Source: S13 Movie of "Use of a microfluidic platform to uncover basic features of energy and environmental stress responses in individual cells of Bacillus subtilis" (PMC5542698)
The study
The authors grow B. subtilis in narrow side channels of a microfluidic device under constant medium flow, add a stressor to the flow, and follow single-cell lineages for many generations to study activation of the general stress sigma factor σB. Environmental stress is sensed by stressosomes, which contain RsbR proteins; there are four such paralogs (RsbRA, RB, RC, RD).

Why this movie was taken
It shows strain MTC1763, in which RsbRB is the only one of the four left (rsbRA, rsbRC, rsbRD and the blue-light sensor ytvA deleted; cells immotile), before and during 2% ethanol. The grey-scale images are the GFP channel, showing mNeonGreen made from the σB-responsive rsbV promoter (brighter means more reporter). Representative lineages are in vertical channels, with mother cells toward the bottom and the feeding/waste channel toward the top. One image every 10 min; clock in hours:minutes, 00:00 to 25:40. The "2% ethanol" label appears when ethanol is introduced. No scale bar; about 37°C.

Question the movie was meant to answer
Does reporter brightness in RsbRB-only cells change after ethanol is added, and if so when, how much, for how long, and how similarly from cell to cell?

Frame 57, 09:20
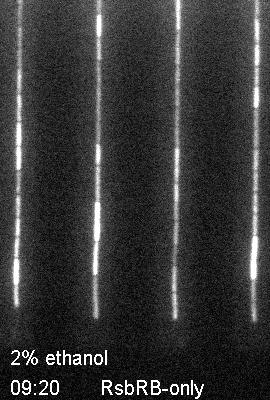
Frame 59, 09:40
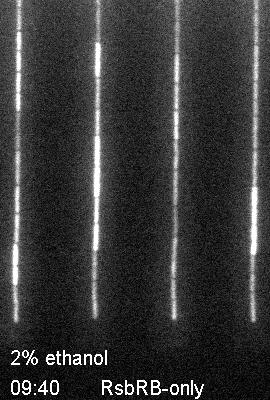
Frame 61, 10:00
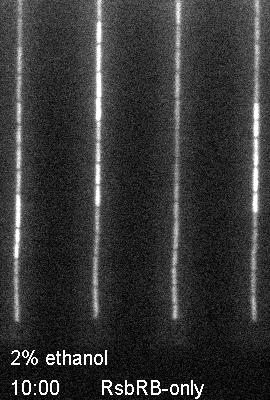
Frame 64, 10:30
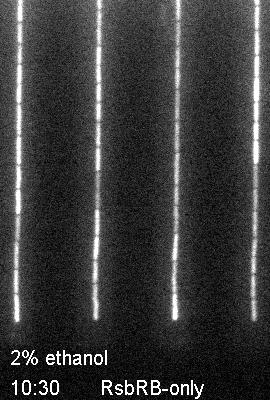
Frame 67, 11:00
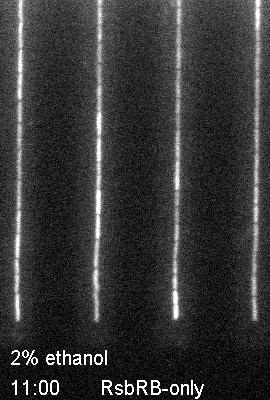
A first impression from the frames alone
Second shared σB rise with a second brief growth slowdown, about 80 min after the first. Seen: the files stretch more slowly from 10:00 to 10:20 (about 1.18-fold per 10 min), then reporter rises in all four separate lineages by 10:20-10:30 and growth recovers. The order (slow growth, shared rise, recovery) repeats that at 09:00-09:20 on a smaller scale. Nothing in the background describes a second stimulus. The field also looks hazier at 10:10, so a disturbance of medium, flow or optics is possible. Established: lineages in separate channels share only medium, temperature and imaging. Inference: a second common step (ethanol concentration, flow pause or temperature) may have re-triggered RsbRB stressosomes while they were already active. The other reading is a damped, ethanol-synchronised second pulse intrinsic to this strain.

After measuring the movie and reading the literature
A second shared slowdown and reporter rise
In one movie, about an hour after the ethanol label appears, bacteria in all four channels briefly slow their growth together for a second time and make more stress reporter, possibly because their shared medium changed in a second step, which the movie cannot prove.

What is missing comes first: there is one RsbRB-only movie, no tracer for ethanol arrival and no pump log. The event can be established; its cause cannot.

Bacteria in a dead-end channel form a single file, so how far their pattern moves between images measures growth apart from brightness. Files stretched 1.34-fold per 10 min before ethanol and about 1.27-fold after the first shock. From 10:00 to 10:20 all four lanes fell to 1.15-1.20, then recovered to 1.28-1.31. Of 99 testable intervals after ethanol, only these two have every matched lane at or below 1.21. Mother-end reporter rose 38-50% in 4 of 4 lanes, where slower dilution predicts 4-11%. Synthesis per length went from about 2.2 to about 4, and no later window has all four lanes as high.

Limits: over its whole length lane 2 rose little; up to a third of lane pixels are saturated; frame 62 is 12% hazier for one frame, which may exaggerate the first step. Focus measures are steady.

Does reporter activity itself slow growth? Later pulses in the same lanes do not: growth at the ten highest-synthesis intervals is 1.25-1.26, each lane's norm. So the dip needs something besides a pulse. Separate channels share medium and temperature, and a second environmental step is the simplest account, at about 60%. Two versions remain. The first event may be switch handling and the second the main ethanol front: it comes 60 min after the label, transit takes about 50 min, and synthesis in unsaturated cells returned to basal between the events. Or ethanol came first and a disturbance followed: the lasting loss of growth dates from the first event and did not deepen after the second. I cannot choose between them. An intrinsic second pulse keeps about 25%, helped by RD-only's later synthesis rise without a growth dip.

None of five other movies shows a second early shared dip, but none is RsbRB-only and some of their intervals could not be measured.

The paper plots the second reporter peak, in means of 48 and 15 lineages (S4 Fig; also Fig 4C and S7 Fig), without comment. Its division-time plot uses a 100-min window (S6 Fig), and S9 Fig omits RsbRB. The nearest other paper, PMC9765535, describes this strain in ethanol as stochastic and sustained and warns of spurious activity from clogs and flow stoppage. What is left as new is the pairing of that second peak with a growth dip in four lanes of one movie. It is mainly a caution against reading the early double peak as circuit dynamics. The decisive test is repeat runs with dye in the ethanol medium.

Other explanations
1. Intrinsic damped second pulse, ethanol-synchronised (about 25%). For: two early peaks in the mean of 48 lineages; the sigma-B core can oscillate in a model; RD-only shows a second synthesis rise without a second growth dip; 0 of 5 other-strain movies share the dip, which also fits a strain-specific cause. Against: later pulses of equal size in single lanes show no slowing, so a pulse alone does not account for the dip; the 2022 text on the same strain and stressor describes stochastic, sustained activity with no shared second peak mentioned.
2. Sigma-B activity itself slows growth (about 4%). The paper notes general slowing. Against: correlation of lane brightness with growth after frame 75 is 0.25, -0.18, -0.01, -0.35, and growth at the 10 brightest intervals is 1.24-1.26. Lane 4's -0.35 is mildly for it, but its 10 brightest intervals still grow at 1.25 against 1.26.
3. Lamp, focus or display artefact for the whole event (about 3%): may add to the 61->62 step, but cannot produce displacement; brightness stays high in frames 63-65.
4. Slower dilution alone (about 3%): predicts 117-131, observed 145-178.
5. Delayed physiological adaptation to ethanol, with growth slowing and sigma-B following (about 5%): not seen in the five other movies, but RsbRB-only cells were counted in one movie only.

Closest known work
Nearest: PMC9765535 (Hamm 2022, opened in passages; its figures could not be viewed). Same strain MTC1763, 2% ethanol and similar switch. It describes a sustained stochastic RsbRB response, did not reproduce the early RsbRD spike, marks replicate-specific peaks in other traces (wild type in ethanol, RA-only in NaCl) as artefactual, and names clogs and flow stoppage as causes of spurious activity. Left as new: one RsbRB-only movie in which a second reporter peak is paired in 4 of 4 lanes with a 20-30 min growth dip.
PMC5542698 (source, opened): second mean peak plotted, without growth analysis at this resolution.
PMC10900884 (opened in passages): fitness of single-RsbR strains; no second pulse in the passages read.
PMC10431680 (opened in passages): model with single pulse, stochastic pulsing or oscillation; no growth dips in the passages read.
PMC7031267 (seen in search only): biofilm pulsing.

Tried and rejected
Focus change (width and septum depth flat). Lamp or haze as the whole cause (one frame, 12%). Haze as bright cells in the feeding channel: frame 62 haze is fairly even, unlike top-weighted wild-type frame 59. Dilution alone. Single-lane event. Reporter pulses slowing growth in general. A disturbance shared with RD-only: no dip there at frames 61-64, but whether it was the same run is unknown, so this neither excludes nor supports a disturbance limited to one flow line. Withdrawn from my first version: that RA-only has a dip near frame 57 (untestable there), and that the slowdown clearly precedes the rise. An RA-only field brightness step near frame 70 was noted but not pursued.

